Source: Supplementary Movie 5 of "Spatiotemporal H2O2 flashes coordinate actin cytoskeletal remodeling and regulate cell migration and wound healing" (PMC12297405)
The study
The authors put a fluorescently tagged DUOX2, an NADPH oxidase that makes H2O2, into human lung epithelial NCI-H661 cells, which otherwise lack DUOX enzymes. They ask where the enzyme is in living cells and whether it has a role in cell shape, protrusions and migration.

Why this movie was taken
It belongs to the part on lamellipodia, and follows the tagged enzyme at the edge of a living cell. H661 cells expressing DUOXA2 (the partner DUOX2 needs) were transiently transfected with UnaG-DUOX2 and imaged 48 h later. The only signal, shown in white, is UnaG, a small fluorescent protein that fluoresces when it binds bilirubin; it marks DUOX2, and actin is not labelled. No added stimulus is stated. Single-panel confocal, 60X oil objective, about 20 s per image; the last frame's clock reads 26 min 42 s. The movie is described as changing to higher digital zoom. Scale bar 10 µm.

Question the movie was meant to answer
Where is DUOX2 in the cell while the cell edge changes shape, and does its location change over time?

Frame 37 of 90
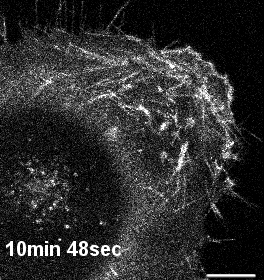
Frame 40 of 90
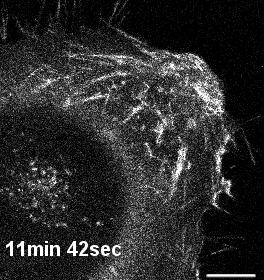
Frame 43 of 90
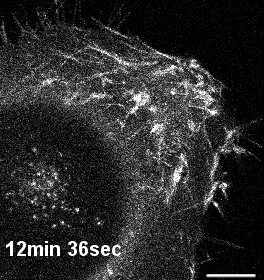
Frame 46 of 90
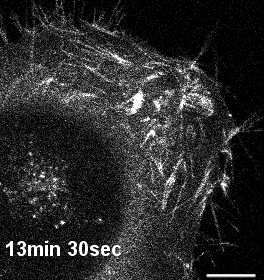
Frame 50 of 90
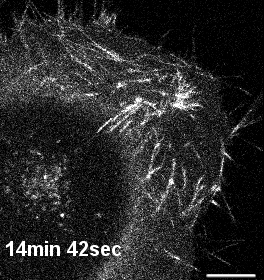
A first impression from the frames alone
The edge switches from a ruffling, DUOX2-rich state to a flat, DUOX2-poor state, and does not switch back. Seen: until about 12 min the front always has a DUOX2-rich cord, wedge or patch close behind it, even though that structure tightens and frays many times. From 12 min 36 s it fragments. By 13 min 30 s a smooth, dim sheet covers the edge, and no cord re-forms at the margin by 26 min 42 s. The diffuse sheet signal and the deep puncta persist (earlier notes). The cell-body rim, which depends on focal height, keeps nearly the same position and width. Global bleaching or a focal jump is therefore unlikely. Inference: the edge may have two states, and the switch comes as advance stops, so loss of local DUOX2 could be a cause, a consequence or only a readout of ruffling ending. The order visible here is retraction and compaction first, band loss second, which argues weakly against DUOX2 loss triggering the stop.

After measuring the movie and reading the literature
Bright enzyme ruffles move inward and fade
In one cell the bright enzyme-rich ruffles at the front drift inward and fade over about five minutes after the edge starts to retract, leaving a smooth, dim edge; the paper already says the enzyme leaves the edge when extension stops, and in a second cell smooth edge becomes ruffled again.

What cannot be tested comes first. The movie has no membrane marker, no actin label and one optical slice, so it cannot say whether DUOX2 per unit membrane falls, or why.

The change itself is real in this one cell. Bright pixels fill about 36% of the outermost 3 µm until frame 43, 6% by frames 47-50 and almost none from frame 56 to 90. It takes four to five minutes, slower than first described. Bleaching is not the reason, because cell-body signal holds steady.

The first reader's order is right: sector area peaks at frame 36 and falls while edge signal is still maximal at frame 40. But the edge does not just stop; it retracts for about ten minutes.

The bright material drifts inward as it goes. Patch matching gives almost no radial motion before frame 36, then 0.40, 0.62 and 0.95 µm/min inward in successive periods, with 87% of patches moving inward in frames 51-58. An injected shift was recovered and an in-place fade gave zero. This corrects a faster estimate of about 2 µm/min, which fading could mimic.

Movement is not the whole story. The outermost zone loses 1.7 units while a zone further in gains 0.7, and that gain is later lost without reappearing near the nucleus. Total signal in the frame drops 28%. Endocytosis, movement out of the slice or unfolding could each explain this. Puncta near the nucleus rise slightly, as endocytosis predicts, but the in-plane gain is far smaller than the loss.

The no-return idea is not supported. In Movie 1, the only other UnaG-DUOX2 movie opened and also one cell, a ruffle moves in and leaves flat edge (by eye), then flat edge becomes ruffled again: from 0% to 28% and 0.6% to 40% bright pixels in two boxes. Movies 3 and 6 carry a peroxide sensor and cannot test DUOX2.

The most likely account is an ordinary ruffle cycle: ruffles stop being renewed, move centripetally and fade, as a review describes (PMC11507850). The source paper already reports DUOX2 leaving when extension ceases, as internalization. Its Fig. 4d stops at 12 minutes, before the loss, and Supplementary Fig. 4 shows fixed cells only. What remains new is a lag and an inward speed from one event. I score it low.

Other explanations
1. Endocytosis of DUOX2 (the authors' reading). For: unaccounted fading; puncta fraction up from 3.7 to 5.0% and nuclear-region mean up about 12%. Against: the in-plane cell-body disc gains only 0.1-0.3 units while the sector loses about 7; out-of-plane vesicles would be missed. 20% as main cause; may well act together with ruffle motion.
2. Ruffles leave the optical slice. For: signal is lost in plane, one slice only. Against: tracked lateral motion, steady cell-body signal. 13%; cannot be excluded.
3. One-way two-state switch, or DUOX2 loss stopping protrusion. Against: retraction precedes loss (1 of 1); Movie 1 returns to ruffled (1 of 1). 2%.
4. Global bleaching or display change: excluded by steady cell-body signal.

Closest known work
PMC12297405 (source, opened): same loss when extension ends; does not measure the lag or inward motion.
PMC11507850 (opened at passages): review; ruffles move centripetally towards the cell body and fade. Nearest outside the source: same motion, not DUOX2.
PMC4029798 (opened at passages): photoactivated Rac1 gives extension and ruffling, then retraction when off; no oxidase.
PMC12752515 (opened at passages): Rap2 recruited to retracting ruffles; different protein.
PMC11217499, PMC7443568 (abstract only): membrane topography alone can vary apparent local density or membrane amount.
Left as new: only the measured lag and inward speed for tagged DUOX2, in one cell.

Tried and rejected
The earlier 1.8-2.0 µm/min figure came from the outer limit of bright pixels, which also moves if the outer part simply fades; replaced by patch matching with controls, about half as fast. Velocity-intensity cross-correlation followed the trend and changed sign between halves. First run used a wrong scale. Whole-cell masks in Movie 1 were cropped and jumped near 8.5 min; fixed boxes and eye used instead. HyPer7-MEM rejected as neutral marker because it responds to H2O2.

